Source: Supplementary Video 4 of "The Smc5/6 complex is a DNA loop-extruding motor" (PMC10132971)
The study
The authors purify the Smc5/6 complex, an SMC-family ATPase, from budding yeast (Saccharomyces cerevisiae) and watch by single-molecule fluorescence microscopy what it does to DNA in vitro. No cells are filmed.

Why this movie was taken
To follow one DNA molecule and labelled Smc5/6 together. A 48.5-kbp lambda DNA is tethered at both ends to a passivated glass surface, stained with Sytox Orange and imaged with ATP and without buffer flow. Wild-type Smc5/6 carries a SNAP tag on its Nse4 subunit, with at most one Alexa 647 dye per complex (about 68% labelled); the dye can photobleach. The two colours are excited alternately. Rows: DNA (top), Smc5/6 (middle), merge (bottom; DNA cyan, Smc5/6 red). Top and middle use a false-colour intensity scale, blue low to red high. Right: current image. Left: kymograph, position along the DNA (vertical) against time (horizontal), filling in up to the green line. Printed clock 0.0 to 69.0 s; white bar unlabelled.

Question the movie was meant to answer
How do the DNA and Smc5/6 signals change over time, where are they relative to each other, and how many labelled complexes are present?

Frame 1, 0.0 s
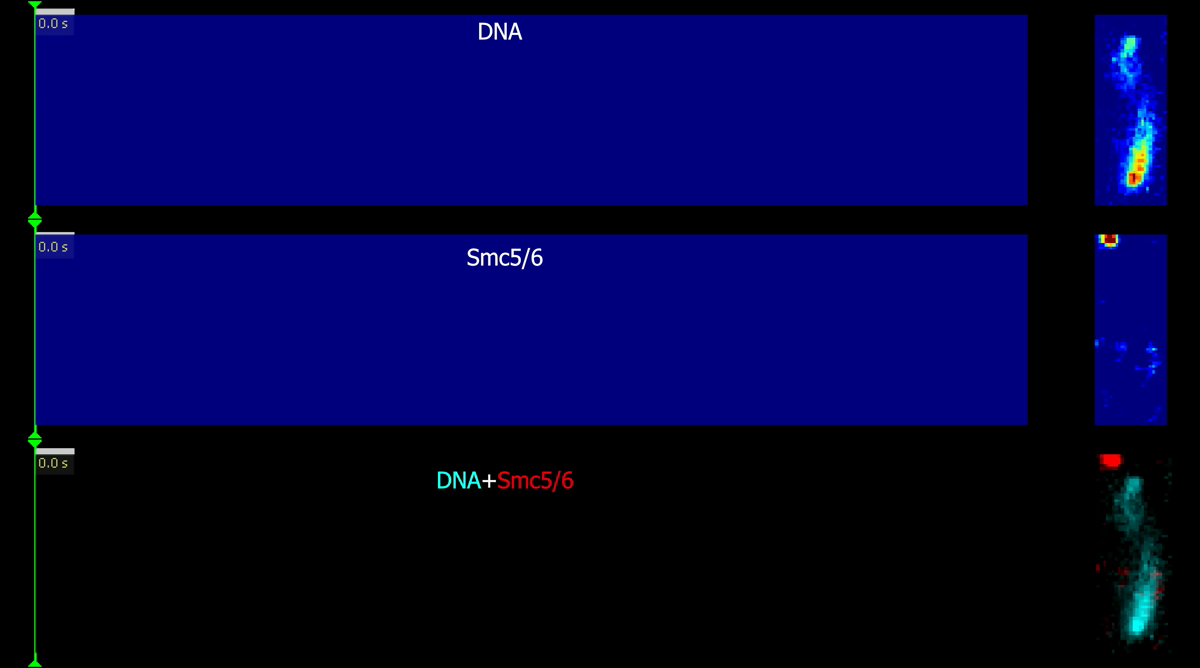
The system is one lambda DNA molecule, held at both ends with slack between, and purified yeast Smc5/6 supplied with ATP. Smc5 and Smc6 are long coiled-coil arms joined at a hinge, with ATPase heads bridged by the kleisin Nse4, the subunit carrying the dye. In cells the complex helps maintain genome stability during replication and recombination. Its relatives condensin and cohesin use ATP cycles to reel DNA into loops; the experiment asks whether Smc5/6 does something comparable, and how many complexes it takes. If DNA is gathered, Sytox Orange should concentrate in one spot while the rest of the tether loses signal, and Nse4 dye steps should help count complexes, although unlabelled ones stay invisible.

At 0.0 s the DNA is spread between its tethers, diffuse and broad as expected for a slack polymer in thermal motion without flow. It is denser toward one end and sparse in the middle. A single frame cannot say whether that is chance coiling or an early DNA accumulation. No clear Smc5/6 spot sits on the DNA: the only strong one lies just beyond the opposite, dimmer end, probably a complex stuck to the surface, and the faint specks beside the DNA are near background. The kymograph is still empty, so no history is available yet.

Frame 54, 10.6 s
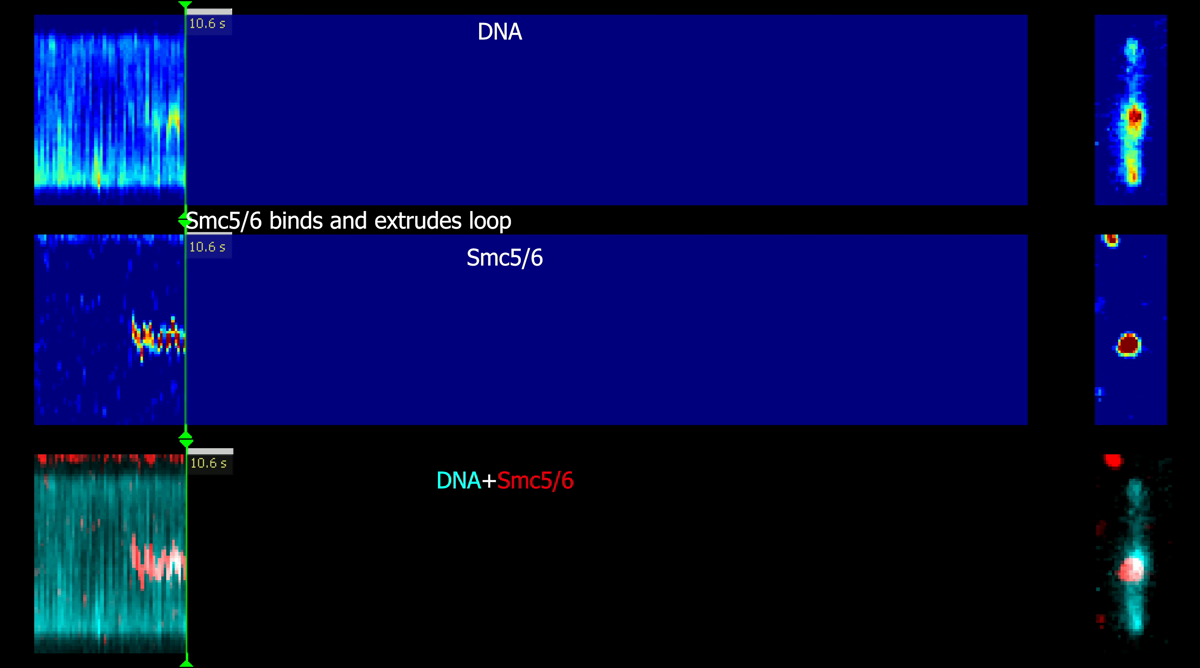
Smc5/6 has loaded onto the DNA and begun gathering it. The labelled Nse4 signal appears within a single 0.2 s exposure at about 6.8 s, roughly midway along the tether, and stays on the DNA, jittering as the slack polymer carries it in thermal motion. At arrival the DNA there is no denser than in its earlier thermal fluctuations. From about 8 s it is denser than anything seen before binding, and by about 9.2 s a compact Sytox Orange spot coincides with Smc5/6. Binding therefore precedes detectable accumulation by about 1 to 2.5 s.

That order fits the authors' label, loop extrusion: the bound complex probably uses ATP cycles to reel flanking DNA into a growing loop. Brief chance coiling or local compaction is not yet excluded; continued growth at the expense of the flanks would argue for a loop. The sudden onset suggests one particle arriving, but it could carry one dye or two. The signal is at the top of its scale, and a few single-exposure dips, as at 9.0 and 10.2 s, recover at once, so the count must wait for lasting steps.

The DNA-dense end seen at 0.0 s stays dense before any labelled Smc5/6 binds, so it is probably a property of the tether or illumination rather than an early loop, though an unlabelled complex would be invisible.

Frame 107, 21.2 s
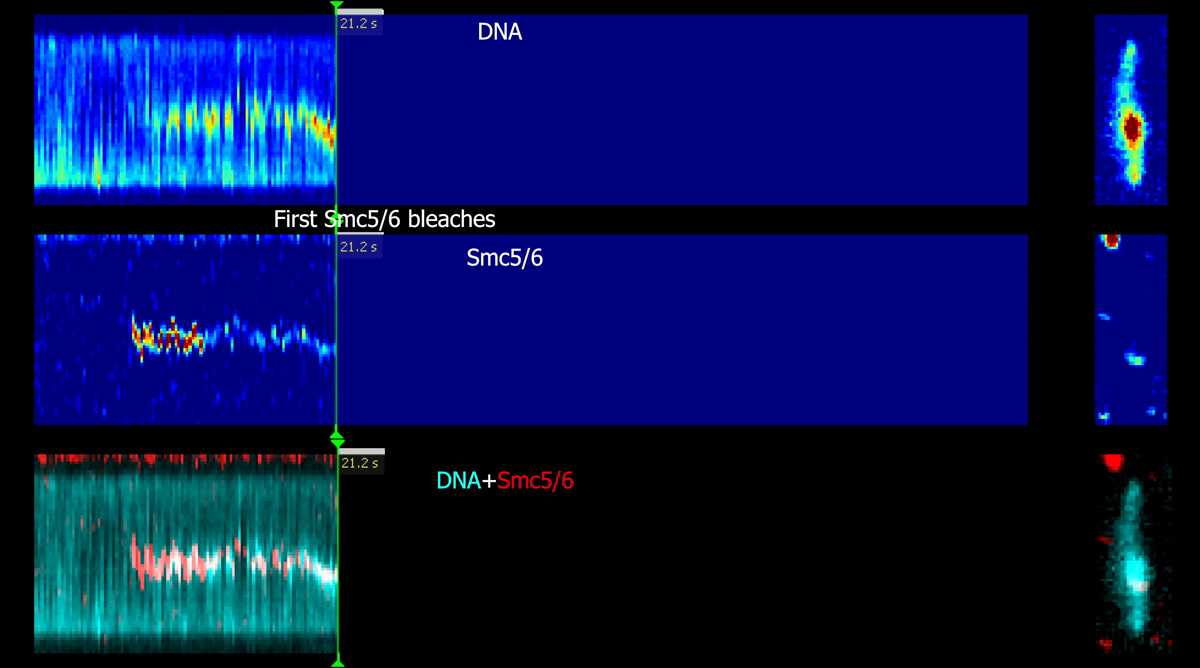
The DNA accumulation survives the loss of most of the Nse4 dye signal, so Smc5/6 is probably still holding it. At about 11.8 s the labelled signal drops sharply to roughly a third of its former brightness, then persists on the DNA focus to 21.2 s. Unlike the earlier dips it does not recover. The abrupt loss fits the authors' label, bleaching of one dye. One complex leaving would look similar in this channel, although the DNA focus does not collapse.

Because each complex carries at most one dye, signal before and after the step points to at least two labelled complexes. They appeared together at about 7 s, so they probably landed as a pair. The drop is larger than the half expected for one of two equal dyes; motion blur of the remaining dye could explain that, but a third dye is not excluded.

For roughly 10 s the focus stays near mid-tether, which makes chance coiling unlikely. Over this time both flanks dim by a similar fraction, about 30% from before binding, so DNA seems to be drawn from both sides. From about 19.5 s the focus strengthens and shifts with Smc5/6 toward the DNA-dense end by about a tenth of the tether span. Equal reeling from a loop so near the middle should hardly move it, so that arm is now losing more, either by asymmetric reeling or because the loop base slides or travels along the DNA.

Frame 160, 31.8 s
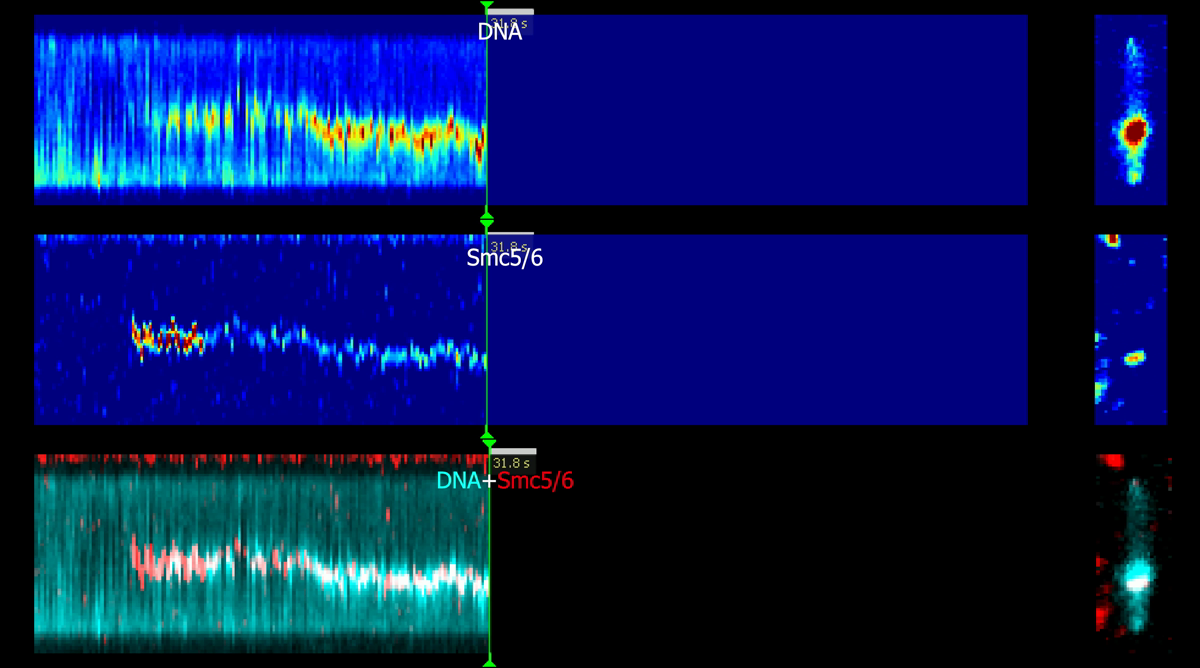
Smc5/6 has turned the weak DNA focus into a stable, dense one, which now looks much more like a loop. After the shift that began at about 19.5 s, the Sytox Orange focus settles by roughly 22-23 s and stays nearer the originally DNA-dense end, brighter overall than before the shift despite frame-to-frame flicker.

Both flanks are now depleted by about a third compared with the start. Total DNA signal has not fallen, so dye bleaching explains little of this. After the shift the far arm is about a sixth longer, yet its brightness per unit length is only slightly lower. It has therefore not been drained and may even have gained a little DNA. The near arm has shortened without becoming denser, so it supplied the net DNA, mostly to the loop. Mainly near-arm reeling would explain this, but some sliding of the loop base is not excluded.

The near-constant position suggests that the asymmetric move has ended and net reeling has slowed. Simulations of SMC motors on DNA with fixed ends predict stalling without reversal as tension builds in the remaining DNA [PMC9122525], and that may be happening here.

The remaining Nse4 signal stays dim and tracks the focus without a further step, consistent with one surviving dye at the loop base; the count of at least two stands.

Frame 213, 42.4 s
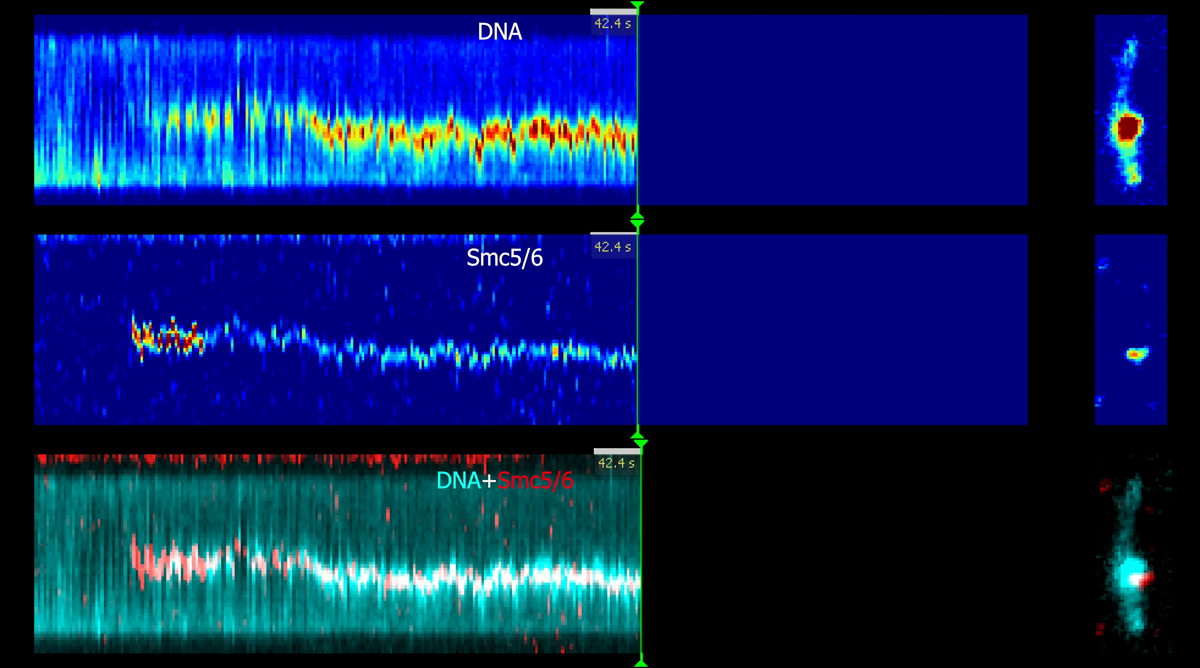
Smc5/6 holds the gathered DNA with little net reeling, consistent with a loop close to stalling. Apart from a short dip toward the nearer end around 31-32 s that soon reverses, the Sytox Orange focus only wanders by a few percent of the tether span through 42.4 s. It stays intense, but it is near the top of the scale, so its growth is better read from the arms. The far arm dims by about another tenth around 32 s and is then flat, so the loop probably gained a little more DNA before tension balanced the motor.

The remaining Nse4 dye stays on the focus at its dim level. A brief brightening at about 36.5 s reverses at once, so it does not indicate another complex arriving. The count of at least two labelled complexes is unchanged.

Smc5/6 lies beside the DNA mass at 42.4 s and on its other side at 37.2 s. A floppy loop swinging around its base could do this, though motion between the alternating exposures could too.

The off-DNA spot disappears abruptly at about 35.8 s, by bleaching or detachment, without affecting the DNA focus, supporting its reading as a surface-bound bystander.

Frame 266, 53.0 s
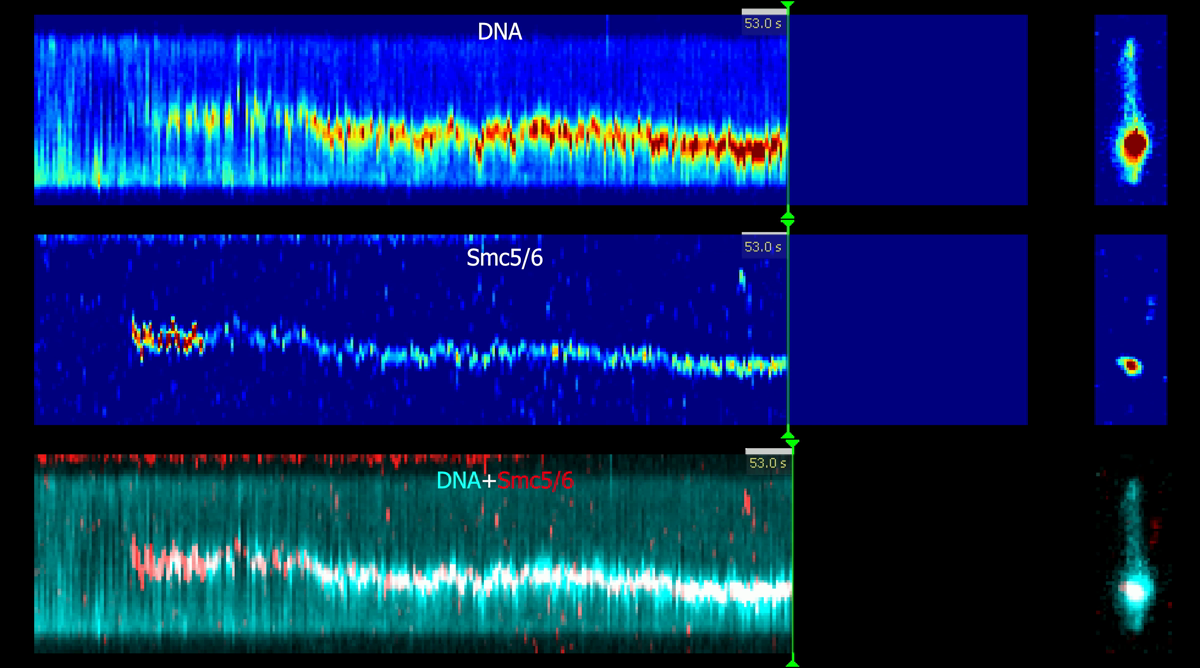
Smc5/6 carries the loop toward the nearer tether without clearly enlarging it. From about 43-44 s the Sytox Orange focus and the remaining Nse4 signal move together, by about 8% of the tether span, settle by about 46 s and hold there to 53.0 s. The focus is more persistently intense afterward, but the scale is near its top and less motion blur would also brighten it.

The arms do not show a second round of reeling. With both ends fixed, a growing loop should raise tension and thin the DNA outside it, yet the far arm keeps nearly the same brightness per unit length while spanning more distance. It has therefore probably gained DNA, roughly what the shortening near arm gave up. The loop base may be sliding or being driven along the DNA, or Smc5/6 may reel in the near arm while DNA slips out into the far one; the movie cannot separate these. Any net growth is small.

The Nse4 signal becomes steadier along the DNA and about a third brighter, probably because the loop base moves less within each exposure; without a clear step, it does not show another complex joining. Brief spots near 48-50 s cross or flank the far arm and never reach the loop, probably transient visitors. The count remains at least two.

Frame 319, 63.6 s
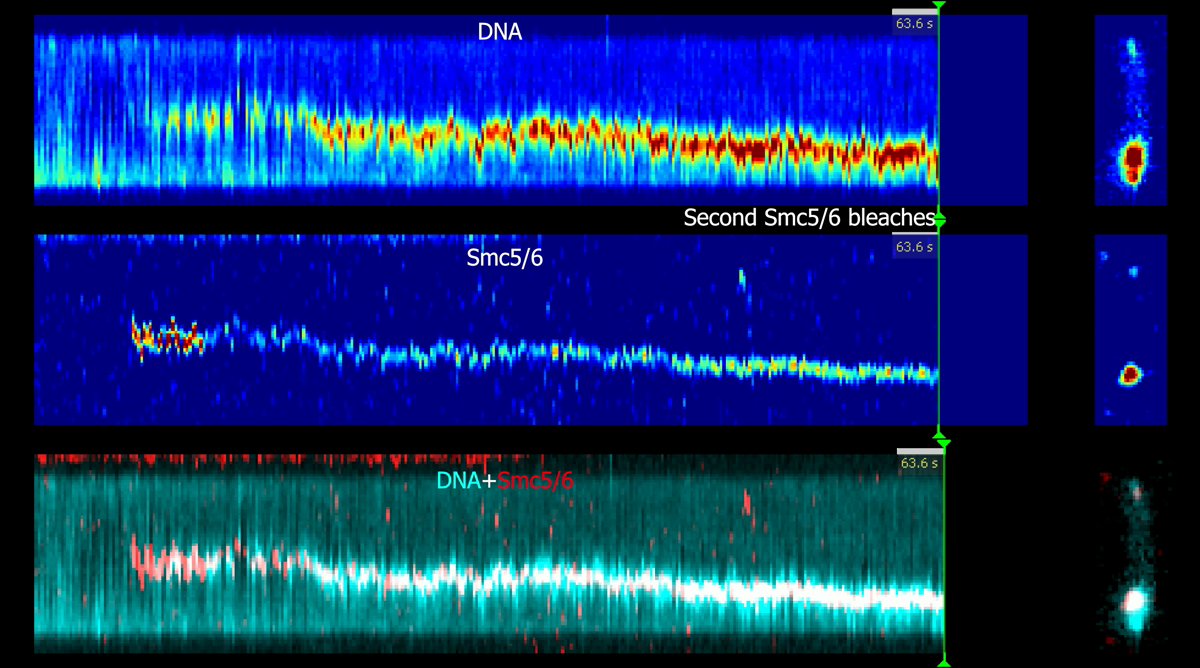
Smc5/6 moves the loop a little closer to the nearer tether, again without a measurable gain in size. The Nse4 signal and the Sytox Orange focus creep together from about 55 to 60 s, by about 4% of the tether span, then almost hold to 63.6 s. The far arm lengthens again, yet its brightness per unit length stays about where it has been since roughly 33 s. DNA lost from the short near arm thus seems to appear mainly in the far arm rather than in a larger loop. That fits movement of the loop base along the DNA, or reeling on one side matched by slippage on the other, better than one-sided growth. The focus is at the top of the scale and its blur overlaps the short near arm, so small changes in either cannot be measured. A loop held at constant size is expected if tension already balances the motor.

The authors' label now announces bleaching of the second Smc5/6, but the Nse4 signal is still present on the focus in this frame, so the loss is not yet visible. If it vanishes in a single step, the two losses would support two labelled complexes, consistent with a pair acting together. With about 68% labelling, an unlabelled partner could still be missed. DNA remaining compact afterward would favour bleaching over dissociation.

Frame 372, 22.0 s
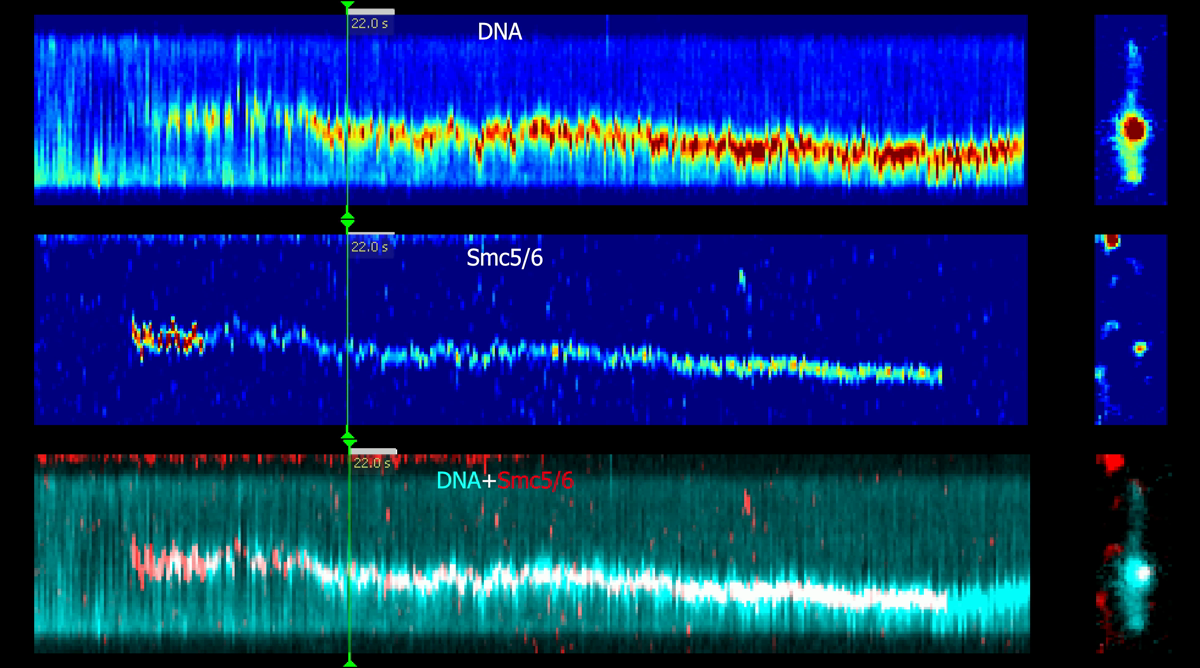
Smc5/6 loses its last visible Nse4 dye abruptly just after 63.6 s, yet the DNA stays gathered until the first pass ends at 69.6 s. That favours bleaching over departure of the complex: in the same study's recording of an unlabelled loop, the focus disperses within about half a second and the arms refill when it is lost. Here the far arm gains no measurable brightness. Unlabelled Smc5/6, or the now-dark complex, is presumably at the loop base, unseen.

The two abrupt losses, near 12 and 64 s, support two labelled complexes that arrived together. This fits a pair extruding the loop, although 68% labelling still permits an unlabelled extra. The movie does not show whether both complexes stayed throughout.

In the last few seconds the Sytox Orange focus drifts back from the nearer tether by about 5% of the span. The loop wandered by similar amounts around 31-36 s, and its fast jitter is not clearly greater than before. The short near arm becomes easier to see because the focus no longer overlaps it, so this does not by itself show DNA being released.

The clock then restarts, so 22.0 s is a replay, not loop collapse or new binding. There, the loop is again nearer mid-tether and the near arm correspondingly longer.

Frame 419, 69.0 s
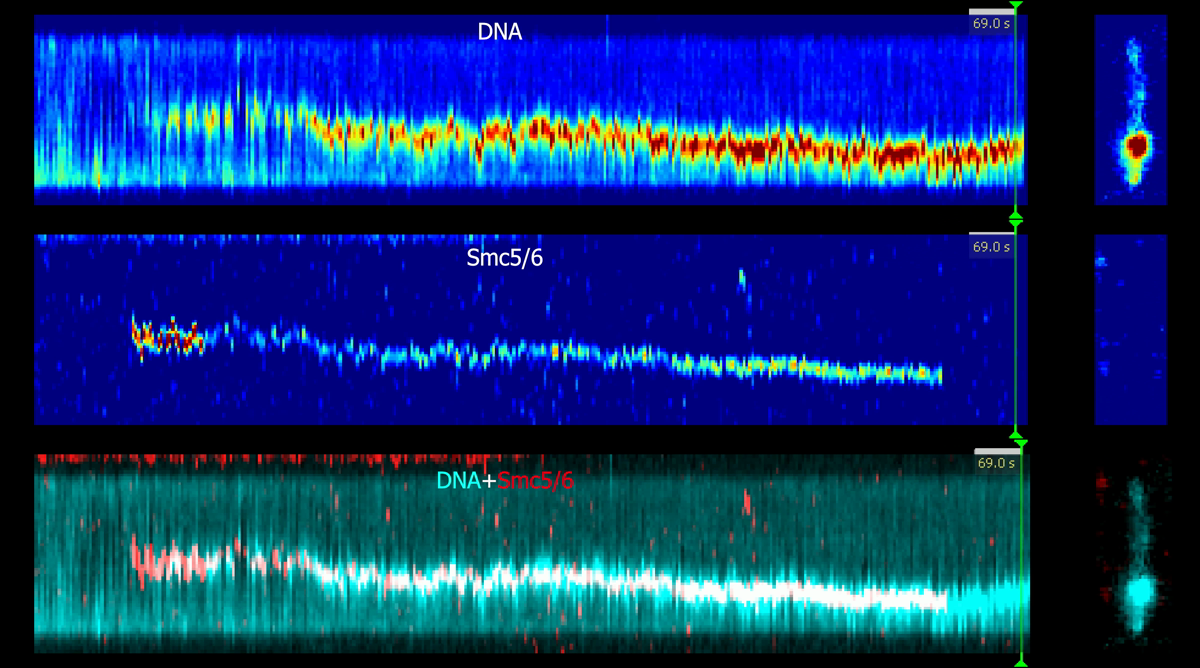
The replay adds no new event: Smc5/6 again gathers the DNA, then carries the compact focus toward the nearer tether, and the focus outlasts the last Nse4 dye. At 69.0 s, about 5 s after that abrupt loss, the Sytox Orange focus is still compact and the far arm still thin, so a complex is probably still at the loop base, unseen.

The endpoint is not quite static. The focus drifts slightly away from the nearer tether over the seconds after the dye goes, which lengthens the near arm and makes it easier to see. The far arm does not brighten, so there is no sign of the loop giving back much DNA; ordinary wandering of the loop is the simplest reading. The case for bleaching is good rather than conclusive: loss of the holding complex should free the loop quickly, but one complex could have left while another, dark or unlabelled, held on.

Overall, two labelled complexes appear to arrive together at about 7 s and DNA accumulates within about 1 to 2.5 s. The arms lose DNA from both sides at first, and by about 33 s are depleted by some 40%. After that they hardly thin further, so the later moves shift the loop more than they enlarge it. Two dye losses support a pair, but do not exclude unlabelled extras.

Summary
Purified Smc5/6, an ATP-driven SMC complex, gathers a slack, end-tethered DNA into one compact focus, consistent with loop extrusion. Labelled Nse4 arrives abruptly near mid-tether at about 7 s. The Sytox Orange focus forms there from about 8 to 9 s. The Nse4 signal falls sharply at about 12 s, while the focus persists, intensifies and shifts toward the nearer tether from 19.5 to 23 s. It holds until about 44 s, moves again until 46 s, then creeps between 55 and 60 s. The last dye disappears just after 63.6 s, but the DNA stays gathered to the end, drifting back slightly.

The arms tell when the loop grows. Until about 19 s both dim by a similar fraction, as in two-sided reeling. During the 19.5-23 s shift the near arm loses more. From about 33 s, some 40% below its starting brightness, the far arm stops dimming. The moves after 44 s therefore relocate the loop, with DNA passing from the near arm to the far one, more than they enlarge it. The plateau probably reflects rising tension.

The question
The movie answers most of it clearly, but the count only partly. Smc5/6 binds before DNA accumulates, then stays with the focus through its shifts (kymographs at 21.2, 42.4 and 63.6 s). DNA becomes concentrated as the flanks dim, and remains gathered after both dye losses (21.2 and 69.0 s). Abrupt losses near 12 and 64 s, after a single arrival near 7 s, support two labelled complexes. The bright phase is nearly twice the steady late signal, as two dyes predict, but two to three times the blurred signal just after the step, so a third dye is not excluded. Unlabelled extras remain possible, and bleaching cannot be fully separated from departure. In companion recordings, a labelled complex described as single travels along DNA without gathering it, and gathering begins when a second joins; both fit a pair. The compact focus implies a loop, but its DNA path is unresolved.

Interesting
First, detectable DNA enrichment follows binding by about 1-2.5 s. Smc5/6 may need time to engage DNA or start its motor, or a small loop may be undetectable. The order is clear; the cause is not. Test lag distributions at different ATP concentrations and with ATPase mutants.

Second, both labels seem to arrive at once, within one 0.2 s exposure. The pair may form before landing, although rapid successive binding is possible. I am moderately confident. Mix two differently coloured Smc5/6 pools, measure their co-arrival, and vary concentration; mass photometry could check for pairs in solution.

Third, the loop keeps travelling toward one tether after it has nearly stopped growing. Smc5/6 might move its whole loop along the DNA, reel on one side while slipping on the other, or simply diffuse. The relocation is clear, but saturation of the focus hides small growth, and this is one molecule. Record without saturation, measure both arms in many loops, and remove ATP after the loop forms to see whether directed moves stop.

